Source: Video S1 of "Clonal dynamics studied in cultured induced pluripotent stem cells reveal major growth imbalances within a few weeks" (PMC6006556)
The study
The authors label cultured human induced pluripotent stem (iPS) cells with RGB marking and follow the coloured sub-clones over time in culture. Three lentiviral vectors carry mTagBFP (blue), Venus (shown green) and mCherry (red) under the EF1α promoter. Each cell integrates a random combination, giving it a colour that its progeny inherit. Colour therefore reports clonal origin, not calcium, cell type or activity.

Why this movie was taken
To test the function of marked cells, they were differentiated towards cardiomyocytes and cast in fibrin as engineered heart tissue (EHT), 500,000 cells per 100 µl strip, held at both ends by flexible silicone posts and matured for about two weeks. The movie is a single-panel colour fluorescence view of one such strip; an on-screen label reads 'EHT derived from RGB-marked iPS cells'. Not stated: which iPS line was used, the passage, the frame interval, playback speed, scale, and whether the posts are in view.

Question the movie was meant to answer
What mechanical behaviour, if any, does tissue made from RGB-marked iPS cells show, and how are the colours distributed in it?

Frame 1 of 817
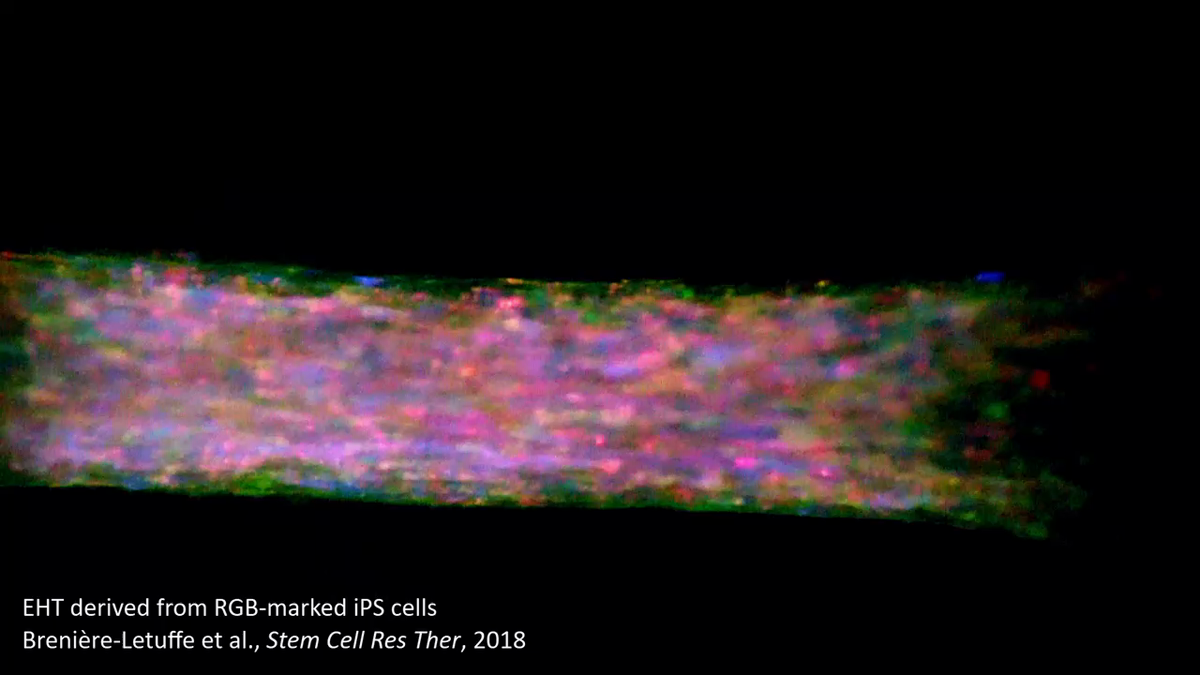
This strip is an engineered heart tissue: cardiomyocytes differentiated from RGB-marked iPS cells, probably with some non-myocytes, embedded in fibrin between flexible silicone posts. In such tissues generally, cells compact the gel, spread along the line of tension and couple electrically through gap junctions. A spontaneous action potential can then spread from cell to cell, calcium release engages the sarcomeres, and the strip shortens against the posts, which spring back and re-stretch it. The movie will test whether cells carrying the integrated vectors still do this together.

The cells already form a continuous, compact band, and many marked patches are drawn out along its long axis, which suggests cells aligned with the load. Clonal origins are finely intermixed, as expected when dissociated cells are cast together, with no single clone occupying a large block. Most of the core combines mCherry and mTagBFP with varying Venus, although overlapping cells in a thick strip blend their signals. Venus-dominated signal lines both margins, with a few mTagBFP-rich patches; this could be a different clonal mix at the surface, or weak background exposed where the tissue is thin. The tissue dims and frays toward one end, perhaps near a post. One still frame cannot show whether it is resting or contracting.

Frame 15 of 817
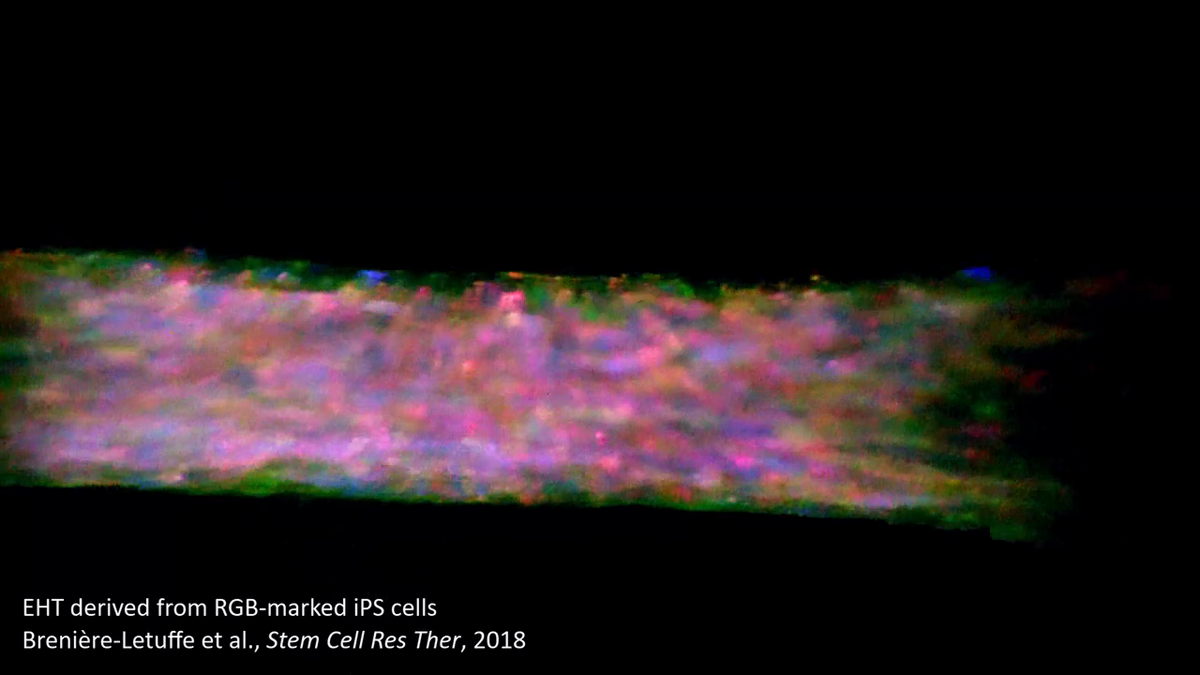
The tissue has begun a contraction. It stayed still through most of this interval, so the first frame showed rest, and then within about two frames the strip shortened. A mTagBFP-rich patch on the margin near the frayed end moved inward, while marked patches in the opposite half moved the other way, toward a middle region that barely shifted lengthwise. The two marginal mTagBFP patches drew about 3% closer together. Opposite-directed movement means the tissue itself is shortening rather than the whole strip drifting, although it also shifts slightly sideways.

Patches of different clonal origin move together in one abrupt step, which fits an action potential spreading rapidly through coupled myocytes, with calcium release switching on cross-bridge cycling along the aligned cells. Neither voltage nor calcium is measured, and the trigger, spontaneous or paced, is unknown. The core's clonal patches blur because the cells are moving or leaving focus, so their softened colours do not indicate changed reporter expression.

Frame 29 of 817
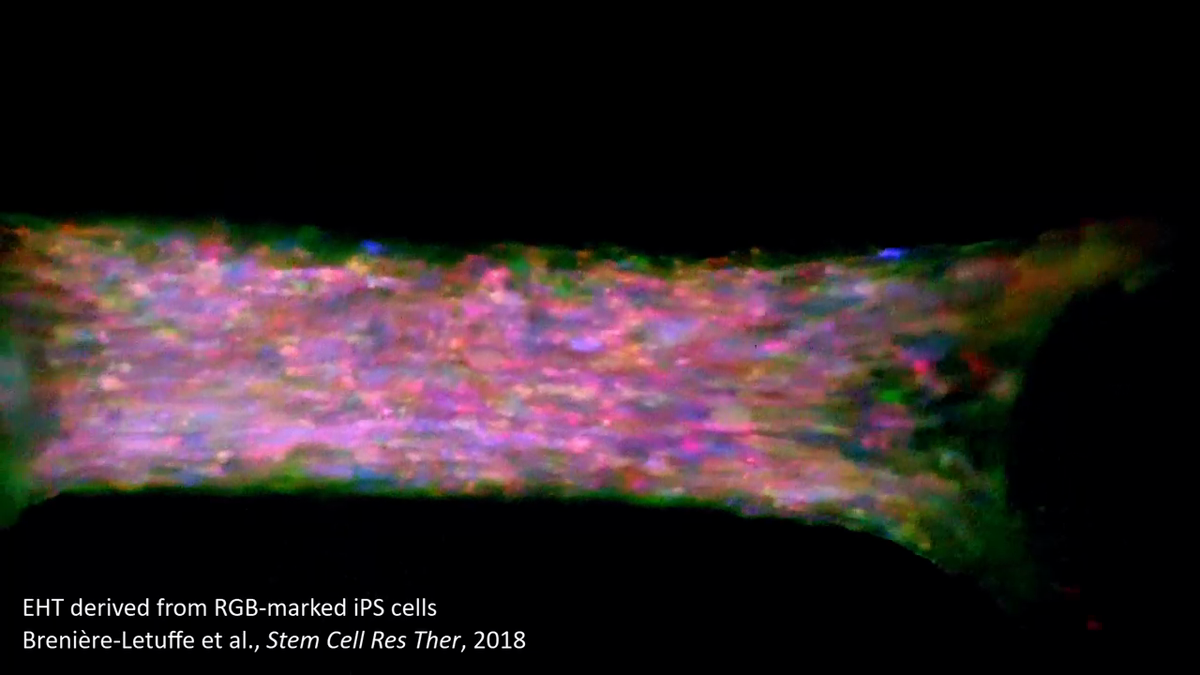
The tissue completes its contraction and then holds it. Most of the shortening comes early, slows by mid-interval and then almost stops, with no relaxation yet. The two marginal mTagBFP patches are now about 14% closer than at the previous note, and the strip is visibly wider around one of them, as expected if a nearly incompressible tissue shortens. Clonally mixed patches move together throughout, so no clone visibly lags.

The end region is drawn inward and now flares around a smooth, curved void, probably where the tissue wraps a flexible post. This suggests the myocytes are bending their supports. The near-halt probably marks peak force, with calcium still keeping cross-bridges active while the bent post pulls back. Frame interval and force are unknown, so its duration cannot be judged.

The core's patches sharpen as motion stops, supporting blur rather than altered expression. The earlier "frayed" end was partly tissue fading out at the edge of the illuminated or focused field.

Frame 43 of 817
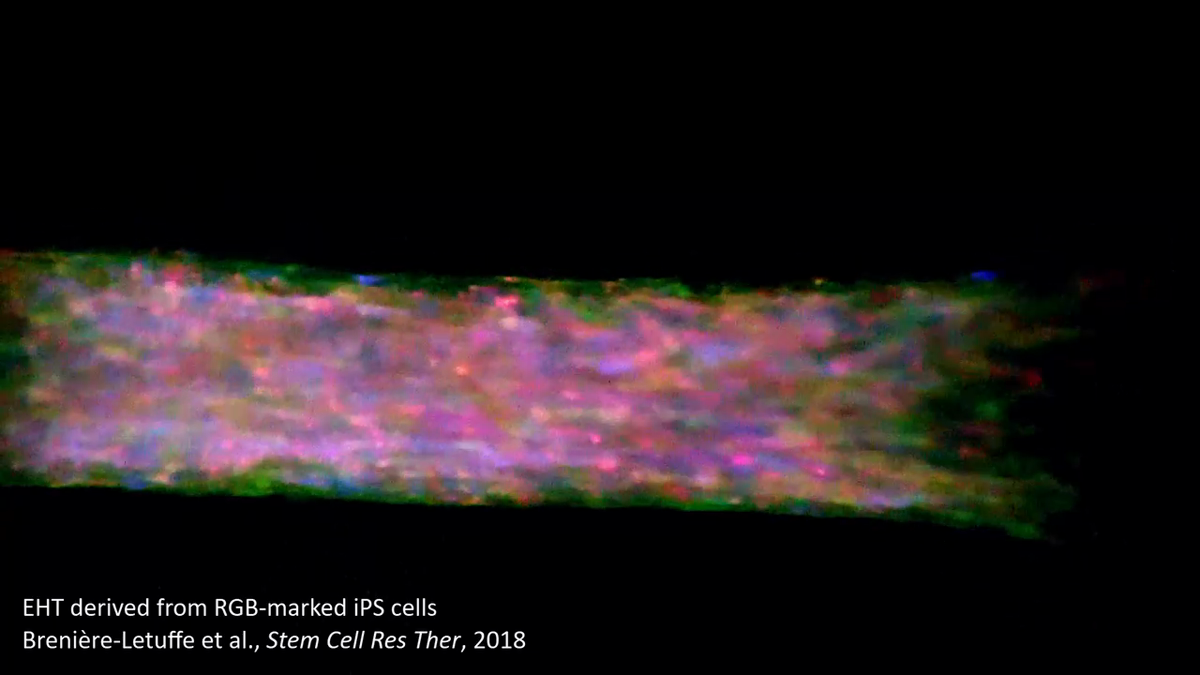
The tissue relaxes. The hold lasts only until about frame 31, when the strip begins to give. Most re-lengthening then takes roughly five frames, and little length change follows. The two marginal mTagBFP patches end about 18% farther apart than at peak shortening, within about 2% of their first spacing, and the strip narrows again. The flared end moves back out of the lit field. So the earlier shortening was a reversible twitch, not lasting gel compaction.

Probably the myocytes' calcium falls as SERCA returns it to the sarcoplasmic reticulum and Na⁺/Ca²⁺ exchange removes some; cross-bridges detach and the bent posts re-stretch the tissue. None of this is measured directly. Patches of different clonal origin return together, with no part visibly staying contracted, as expected if mixed clones repolarise nearly in step. After re-lengthening, both patches shift slightly in the same direction, suggesting the whole strip is settling between its posts.

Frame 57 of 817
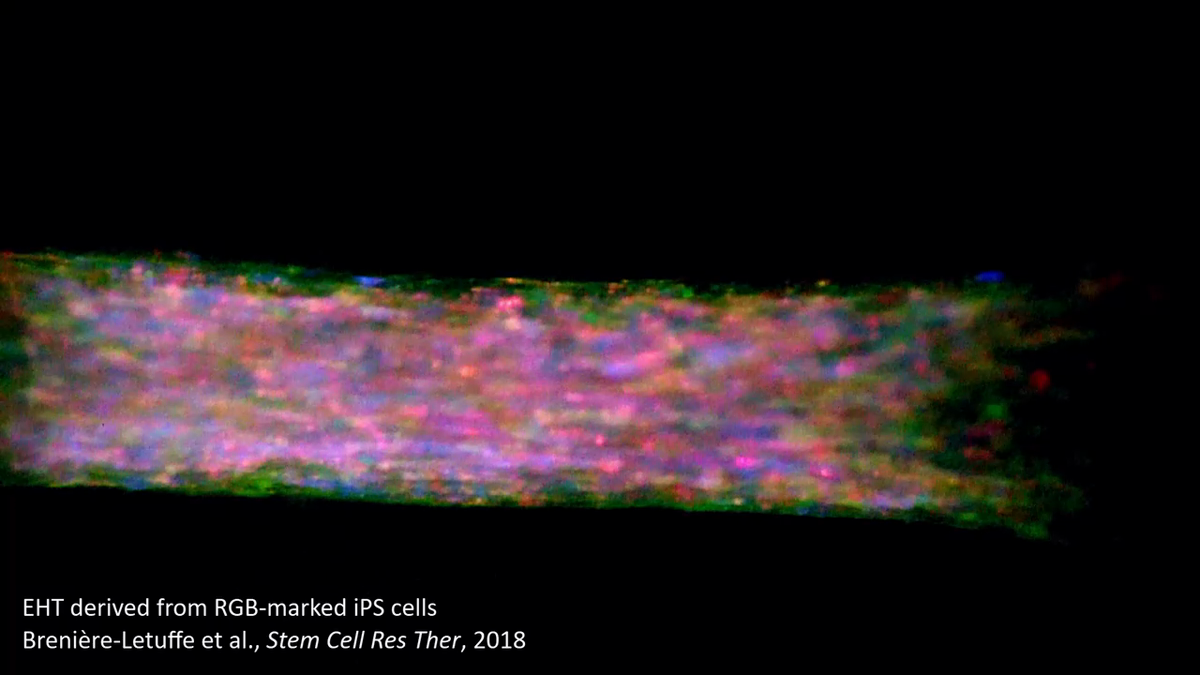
The tissue finishes relaxing and then rests. The two marginal mTagBFP patches separate by only about 1% more, mostly in the first five frames, bringing them to within roughly 1% of their starting spacing. Cells near the post end move outward farthest while the middle barely shifts, so this small residue is still re-lengthening, not just the whole strip settling.

A fast return followed by a slow tail fits most cross-bridges having already detached, with the last calcium being cleared and the stretched matrix creeping viscoelastically as the post straightens. These frames cannot separate the two. No second contraction starts and no clonal patch twitches alone, so the mixed clones appear mechanically quiet together, like diastole. If the beat is spontaneous, some myocytes may be slowly depolarising toward the next action potential, but that is invisible here.

Marked patches become crisper as motion and focus settle, without evident change in their colour mix.

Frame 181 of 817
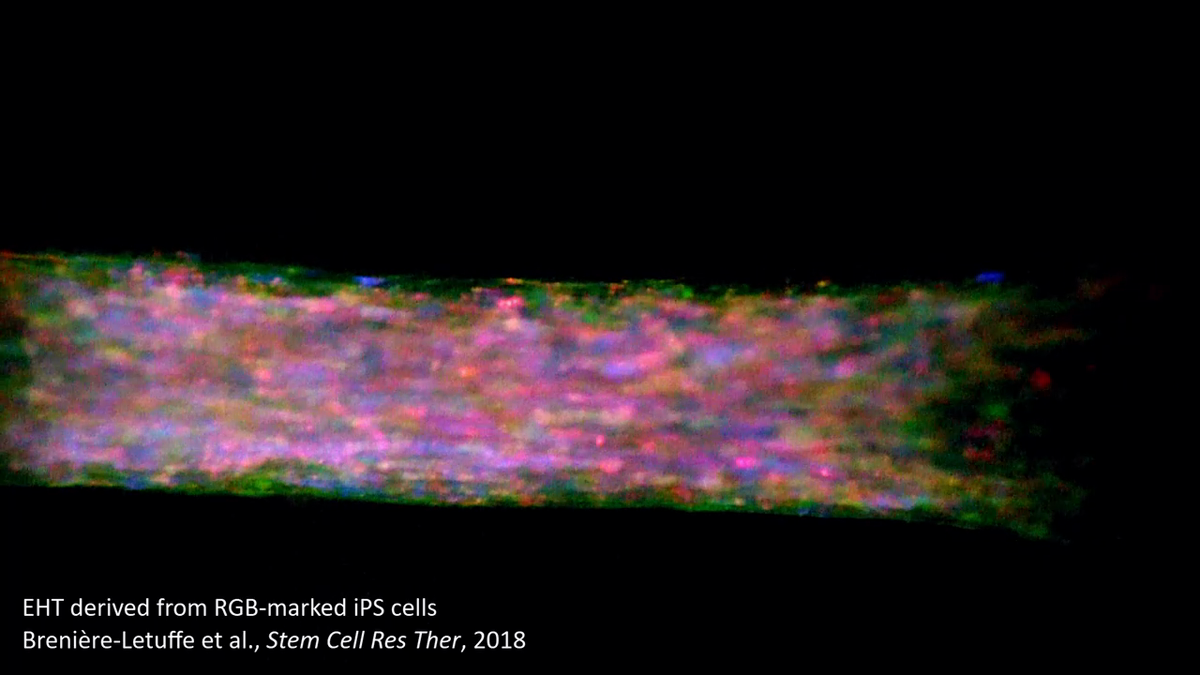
The engineered heart tissue contracts twice more and each time returns to the same diastolic state, so the first twitch was one of a repeating series. In both beats, which peak near frames 85 and 143, the two marginal mTagBFP patches come about 16–17% closer, matching the first. The later one holds for only a few frames before most of the length returns within about seven. At each peak both ends draw inward and flare, so the myocytes are probably bending both posts.

Between beats the patches regain their earlier spacing within measurement error, without visible compaction, lasting shortening or clonal rearrangement. Probably the sarcoplasmic reticulum refills enough each time for similar calcium release, while the elastic posts restore length. Onsets near frames 73 and 131, against 15 for the first beat, give a cycle of about 58 frames. Pacing or spontaneous pacemaking could set this rhythm. Mixed clones still move together, so clones visibly share in the beat, though non-contractile cells could simply be carried along.

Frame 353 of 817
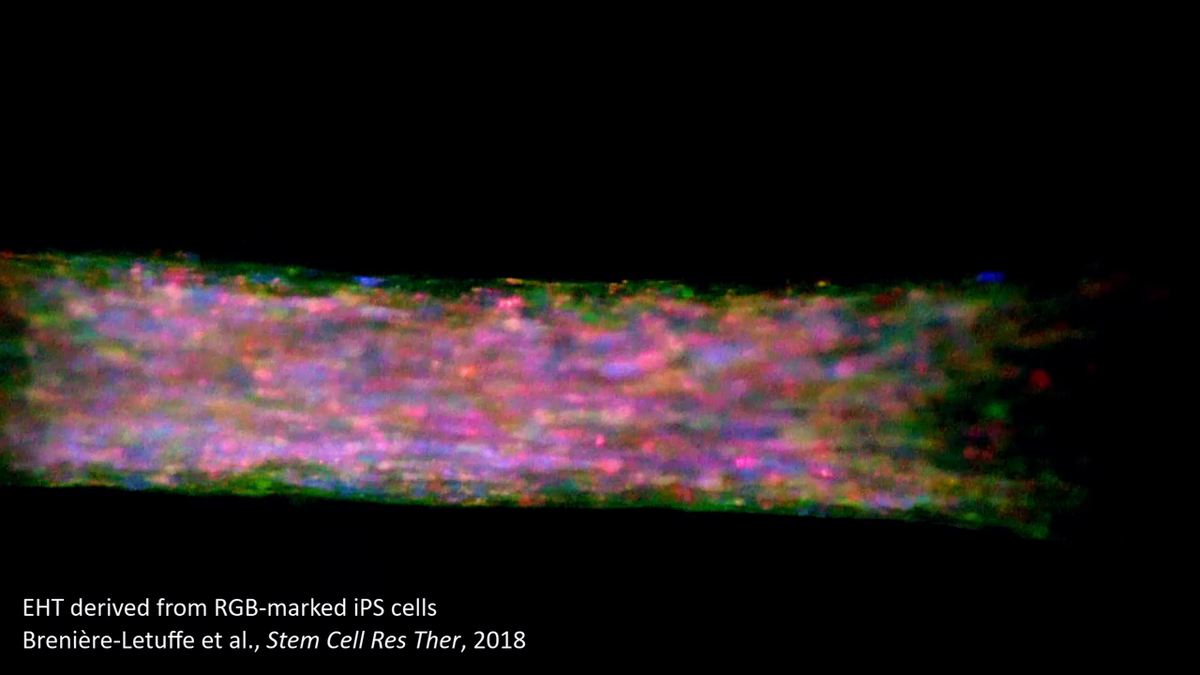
The engineered heart tissue keeps beating without visible rundown, completing three more beats of the same depth. In the latest, the two marginal mTagBFP patches are already about 10% closer by frame 305 and about 16% closer by 311. The myocytes hold near there through 317, and the strip regains most of its length by 325. Both ends again pull inward and flare.

The resting tissue matches its earlier state in length, width and clonal pattern. The myocytes are probably balancing calcium entry and extrusion, refilling their stores each cycle, and have enough ATP to sustain cross-bridge cycling and SERCA. No extra beat or contracture appears.

The cycle has shortened slightly and steadily, from nearly 58 frames to 57. That drift argues against fixed-rate pacing or a looped clip and suits spontaneous pacemaking whose rate creeps up, unless the spacing of the frames itself drifts. Warming is one possible cause: the beating frequency of cardiomyocytes from human iPS cells rises with temperature in other work (PMC10098744). Temperature was not reported here.

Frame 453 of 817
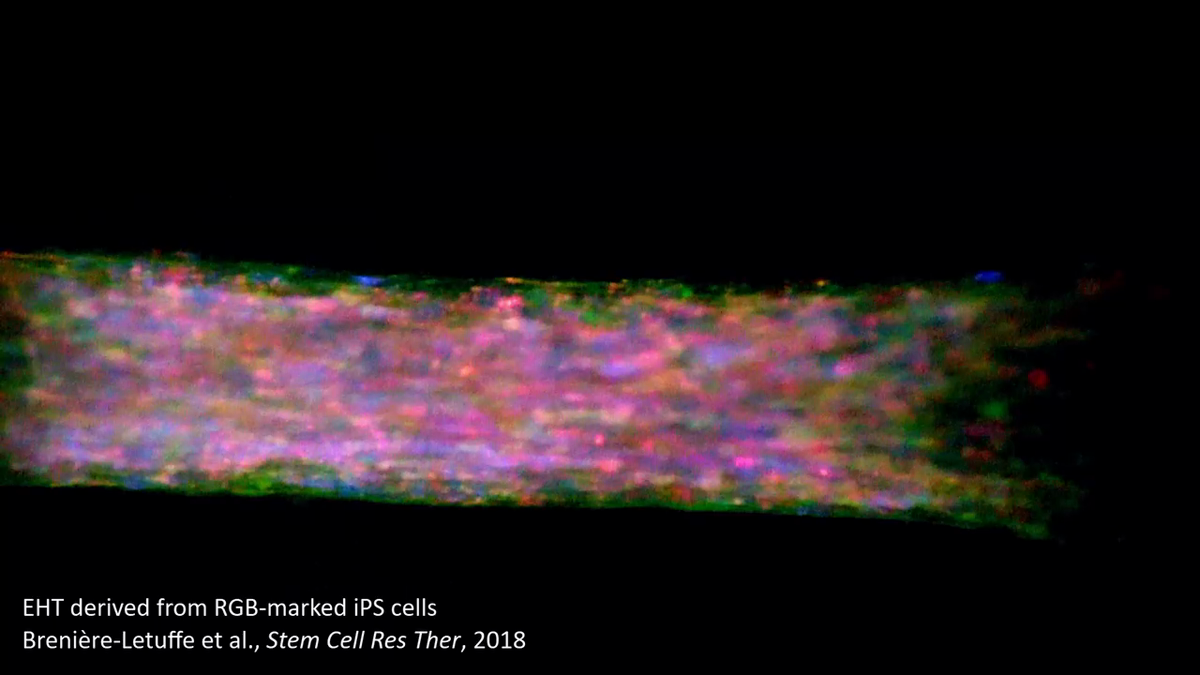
The engineered heart tissue completes two more beats between the same relaxed and contracted states. In the later one, the strip is still long at frame 411, about 7% shorter at 417, and near its peak by 425, with the marginal mTagBFP patches about 16% closer. More than half of that shortening remains at 433; most is gone by 439, leaving a small slow tail. The cycle is now about 56–57 frames.

The core also shortens: dim patches inside it draw together by roughly 15–20% and return, while that region widens by about a tenth. This weakens the idea that most of the core is passively carried by a few contracting zones. Myocytes of mixed clonal origin are probably generating force throughout it, although unmarked or non-contractile cells between them could still be deformed passively.

Clonal patches return to the same neighbours, without rearrangement, lasting compaction or obvious reporter loss.

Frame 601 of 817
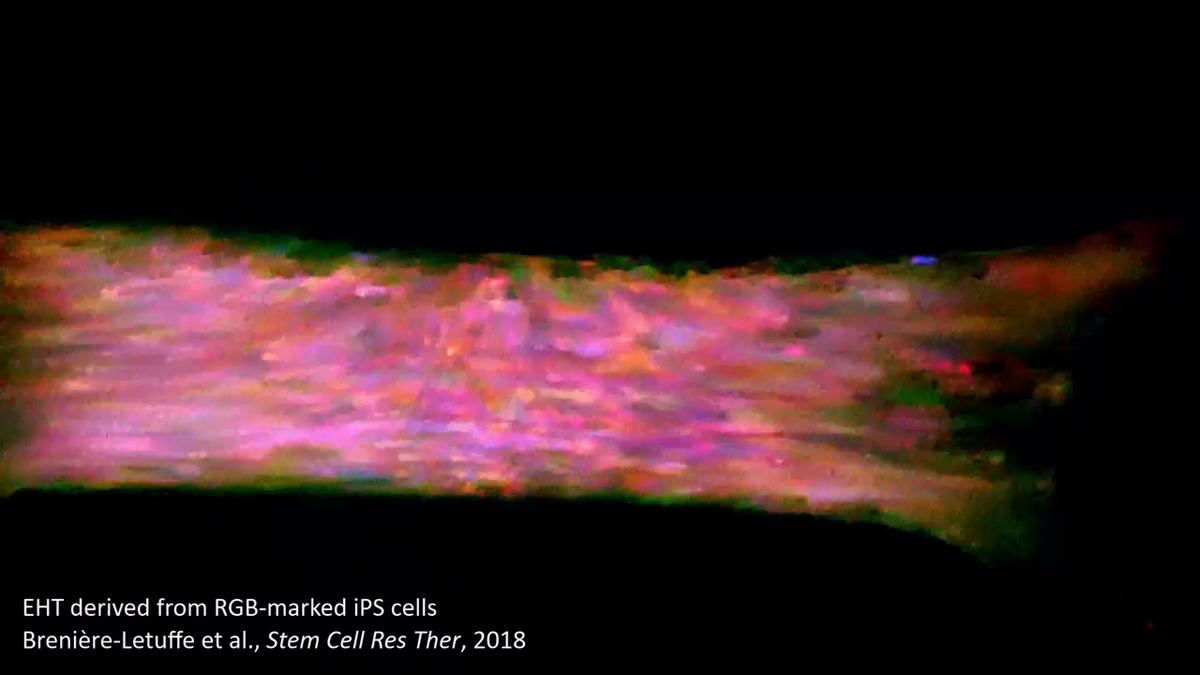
The engineered heart tissue has beaten twice more and is caught partway through relaxation in a third beat. In this one it rests through frame 580 and is already about 10% shorter by 587. The marginal mTagBFP patches are about 16% closer at 594, and roughly two-thirds of that shortening remains at 601. The strip was at nearly the same stage at 545, a cycle of about 56 frames. Calcium is probably falling and cross-bridges detaching while the bent posts pull the tissue back out.

From about frame 540 to 553, within part of one beat, mCherry signal rises over the whole strip at once: by roughly a quarter in the core and more than a third in the thinner tissue near the post end, where mCherry-marked tissue now shows that was too dim before. Venus barely changes and mTagBFP falls only a few percent, so bleaching of the other reporters does not explain it. New reporter expression would need hours, which leaves changed mCherry exposure or display balance. Clonal patches keep their neighbours, so the tissue's clonal architecture has not visibly changed.

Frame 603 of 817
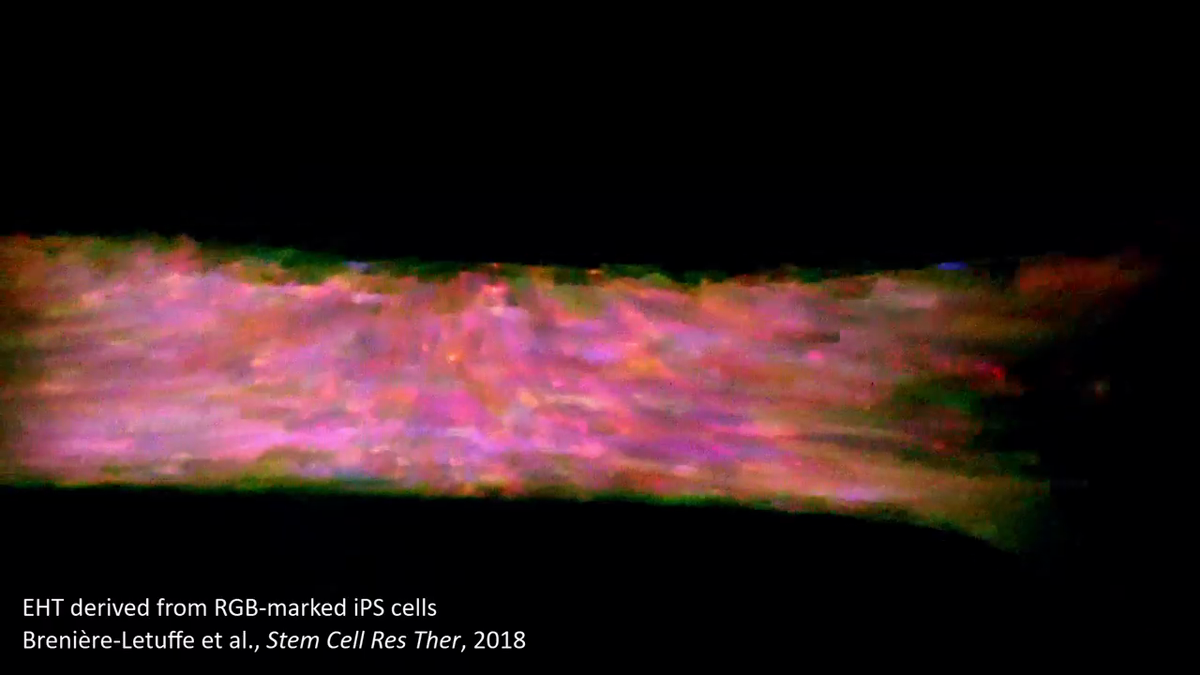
The engineered heart tissue is in the fast phase of relaxation. In only two frames it stretches by about 6–7%, so roughly a third of the beat's shortening remains, and the strip narrows by about 3–4% as it lengthens. The flared post end slides outward.

Differently marked patches move outward in proportion to their distance from a slowly shifting middle, and the halves toward and away from the post both stretch by about 6–7%. The tissue is therefore re-lengthening almost evenly, with no segment or clone visibly holding on or giving way early. Probably the myocytes' calcium is falling nearly together, so cross-bridges detach throughout while the recoiling post and stretched matrix pull. Even stretch would also follow if non-contractile cells were simply carried along by their neighbours.

The patches look softer and the mTagBFP patch duller because they are moving fast, so this does not indicate reporter loss.

